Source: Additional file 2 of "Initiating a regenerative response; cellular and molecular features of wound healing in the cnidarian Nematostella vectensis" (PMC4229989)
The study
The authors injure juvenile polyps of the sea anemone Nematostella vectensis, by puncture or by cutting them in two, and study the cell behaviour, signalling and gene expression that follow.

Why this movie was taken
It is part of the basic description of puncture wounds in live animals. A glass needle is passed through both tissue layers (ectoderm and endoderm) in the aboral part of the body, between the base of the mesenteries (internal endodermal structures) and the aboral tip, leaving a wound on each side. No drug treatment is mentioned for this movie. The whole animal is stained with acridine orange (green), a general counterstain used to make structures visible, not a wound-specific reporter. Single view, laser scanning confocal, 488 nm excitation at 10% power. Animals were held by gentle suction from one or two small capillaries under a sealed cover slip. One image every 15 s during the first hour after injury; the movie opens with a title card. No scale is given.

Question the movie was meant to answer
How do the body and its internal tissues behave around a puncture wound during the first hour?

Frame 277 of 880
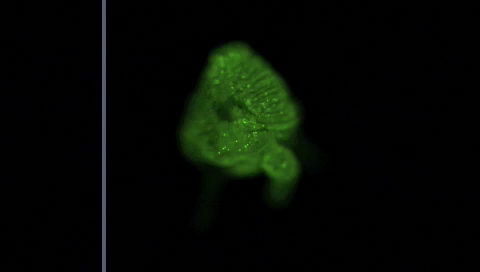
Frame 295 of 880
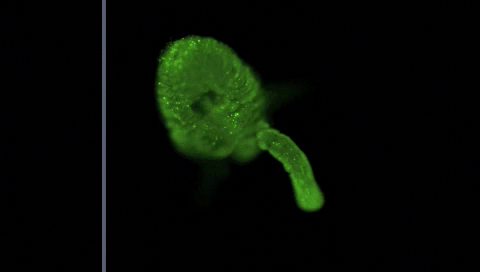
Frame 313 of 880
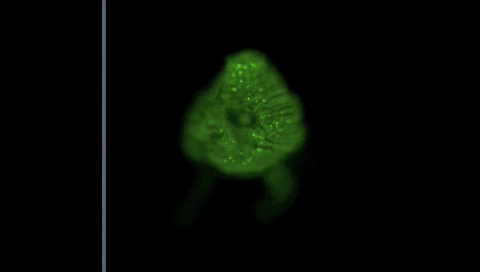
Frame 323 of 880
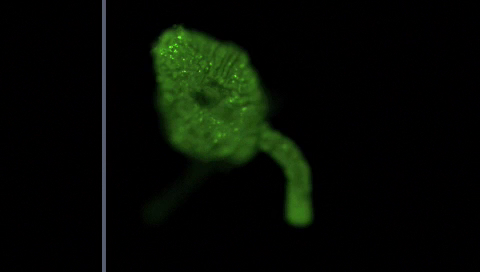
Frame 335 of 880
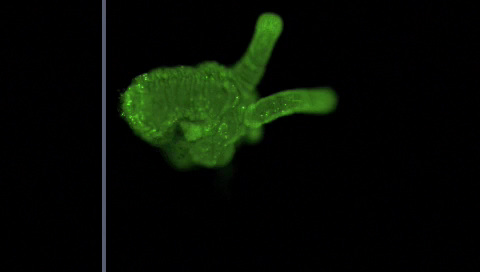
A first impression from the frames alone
Repeating slow swing followed by a sudden upright return, like a relaxation oscillator. Seen: the column drifts sideways over many images, then is an upright cone one image later (311 to 313; similar returns noted at 277, 349, 529 and 565). Where interval timing is clear (277, 313, 349 and 529 to 565) it is near 3 min at 15 s per image. Known: anemones show slow, spontaneous, neurally paced body-wall contractions. Inference: slow loading and fast release could come from a pacemaker, from muscle working against a tethered oral end and letting go, or from contraction triggered by stretch of the wounded wall. The background predicts none of these, and the fast phase is not resolved at this frame rate.

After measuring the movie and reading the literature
Wounded anemone bends, then snaps upright, repeatedly
In the first 22 minutes shown of one punctured, suction-held sea anemone, the body leaned over and abruptly came back upright and shorter seven times, often about three minutes apart, and then stopped; without an uninjured held animal this cannot be tied to the wound and looks most like ordinary polyp contraction.

The tests that would link this behaviour to the wound cannot be run: no uninjured polyp held by suction, no free punctured polyp, and no muscle or nerve recording is available. The cycle is absent in 3 of 3 other movies, though these show close-ups or a later stage; the fairest, another punctured animal in its first hour, lasts about eight minutes and shows only a steady shift.

What is seen is real. One punctured polyp leans to one side and comes abruptly back to an upright cone seven times, at frames 277, 313, 349, 529, 565, 605 and 625. Frame structure does not produce this; the long still section is an annotation freeze that resumes on the same image. Four of six intervals are 3.0-3.25 minutes; the others are 5.0, spanning the freeze, and 1.75. As a rhythm this is weak: the autocorrelation peak is 0.26, p = 0.21 against correlated noise.

The asymmetry of speed is firmer. Returns take one to four images and outward movements two to five; the skew exceeds phase-randomised surrogates, p < 0.001. But the outward phase is not generally a slow approach to a threshold: the column tips over within about a minute, stays leaning for 5 to 17 images, and the lean clearly deepens in only two of seven bouts. After about 22 minutes the pattern ends. 'Relaxation oscillator' claims too much.

The shape at each return is informative. The silhouette's long axis is shorter in seven of seven returns and lengthens again in six of seven, at three thresholds. Focus stays equal in one return (529) while area falls by about a sixth; it drops in the other six, strongly in three, so foreshortening may contribute. I infer a whole-column contraction followed by re-extension. The turn is centred in the oral half, which also fits a held animal straining against its tether.

Mesentery shows in some upright phases and in some leaning ones, which does not favour a wound trigger.

The paper describes deflation, mesentery plugging and suppressed peristalsis, but no such movement in the text retrieved or in Figures 1, 2, 3, 6 and 8. The nearest opened paper reports spontaneous contractions in intact Hydra, most often about three minutes apart; intact Nematostella make faster peristaltic waves. What remains new is a one-sided lean with such contractions in one punctured Nematostella: a new case of a known kind, with its cause untested.

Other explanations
1. Mechanical release at the held point: the animal bends, strains against suction and springs back (about 22%). For: lean always to the same side, fixed point confined to the oral half in 7 of 7 returns, stops after a posture change. Against: re-lengthening in 6 of 7 after the return is not predicted by passive recoil. The capillary contact is not visible, so untested.

2. Wound-triggered contraction, by stretch of the wounded wall or mesentery contact (about 10%). For: wound open throughout; mesentery visible in some upright phases (355, 565-577). Against: also visible while leaning (241, 329, 337) and not evident in upright phases 277-287, 529-545 and 605-607 (by eye); the other first-hour animal shows no return. No uninjured control.

3. Irregular movement in which the 3 min interval is chance (about 10%). For: AR(1) p 0.21, CV 0.33, 0 of 3 repeats. Against: speed asymmetry and four intervals of 12-13 images.

4. Acquisition, stage or editing artefact (about 3%). Against: body shape, tentacles and focus change independently while the image overlay stays fixed; the edit can affect only one interval.

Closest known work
Nearest opened: PMC5698334 (passages). Intact Hydra contract spontaneously 7.8 times per hour, commonest interval about 3 min. Same: repeated whole-column contractions minutes apart in a polyp. Different: Hydra, uninjured, no sideways lean. What is left as new: the same kind of event, with a one-sided lean, in one punctured Nematostella.

PMC7452734 (passages): spontaneous periodic contraction bursts in Hydra mounted between cover slips, altered by osmolarity. Same: no wound needed in a mounted animal. Different: species, axial shortening only.

PMC6825365 (passages): untreated Nematostella make at least one peristaltic wave per minute. Same species; different: radial, faster, no lean.

PMC13089338 (passages): pressure-sensitive aboral valve in Nematostella; passages returned cover hydraulics and matrix, no column swing.

PMC3882753 (search opening only): nerve-cell innexin-2 coordinates Hydra contractions. PMC8664257 (search opening only): inflation and deflation cycles in Hydra spheroids; slow-load idea, different movement.

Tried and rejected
Silhouette axis angle alone was unreliable when the body looks round (wraps at frame 791), so image PC1 and centroid were used for events; the lean-drift test still relies on that angle and is therefore weak. The whole-movie periodicity p-value (0.01) was rejected because the posture change inflates it. The event finder, tried on the main movie, found 4 of 7 returns, so its negative result in Additional file 3 is weak. Additional file 1 steps at about frames 840, 2960 and 3480 look like reframing. Splice artefact at 355/475 tested: a freeze. Focus as sole cause of the smaller silhouette tested: rejected for 529, not for every return. Ten literature searches found no account of this swing in Nematostella.

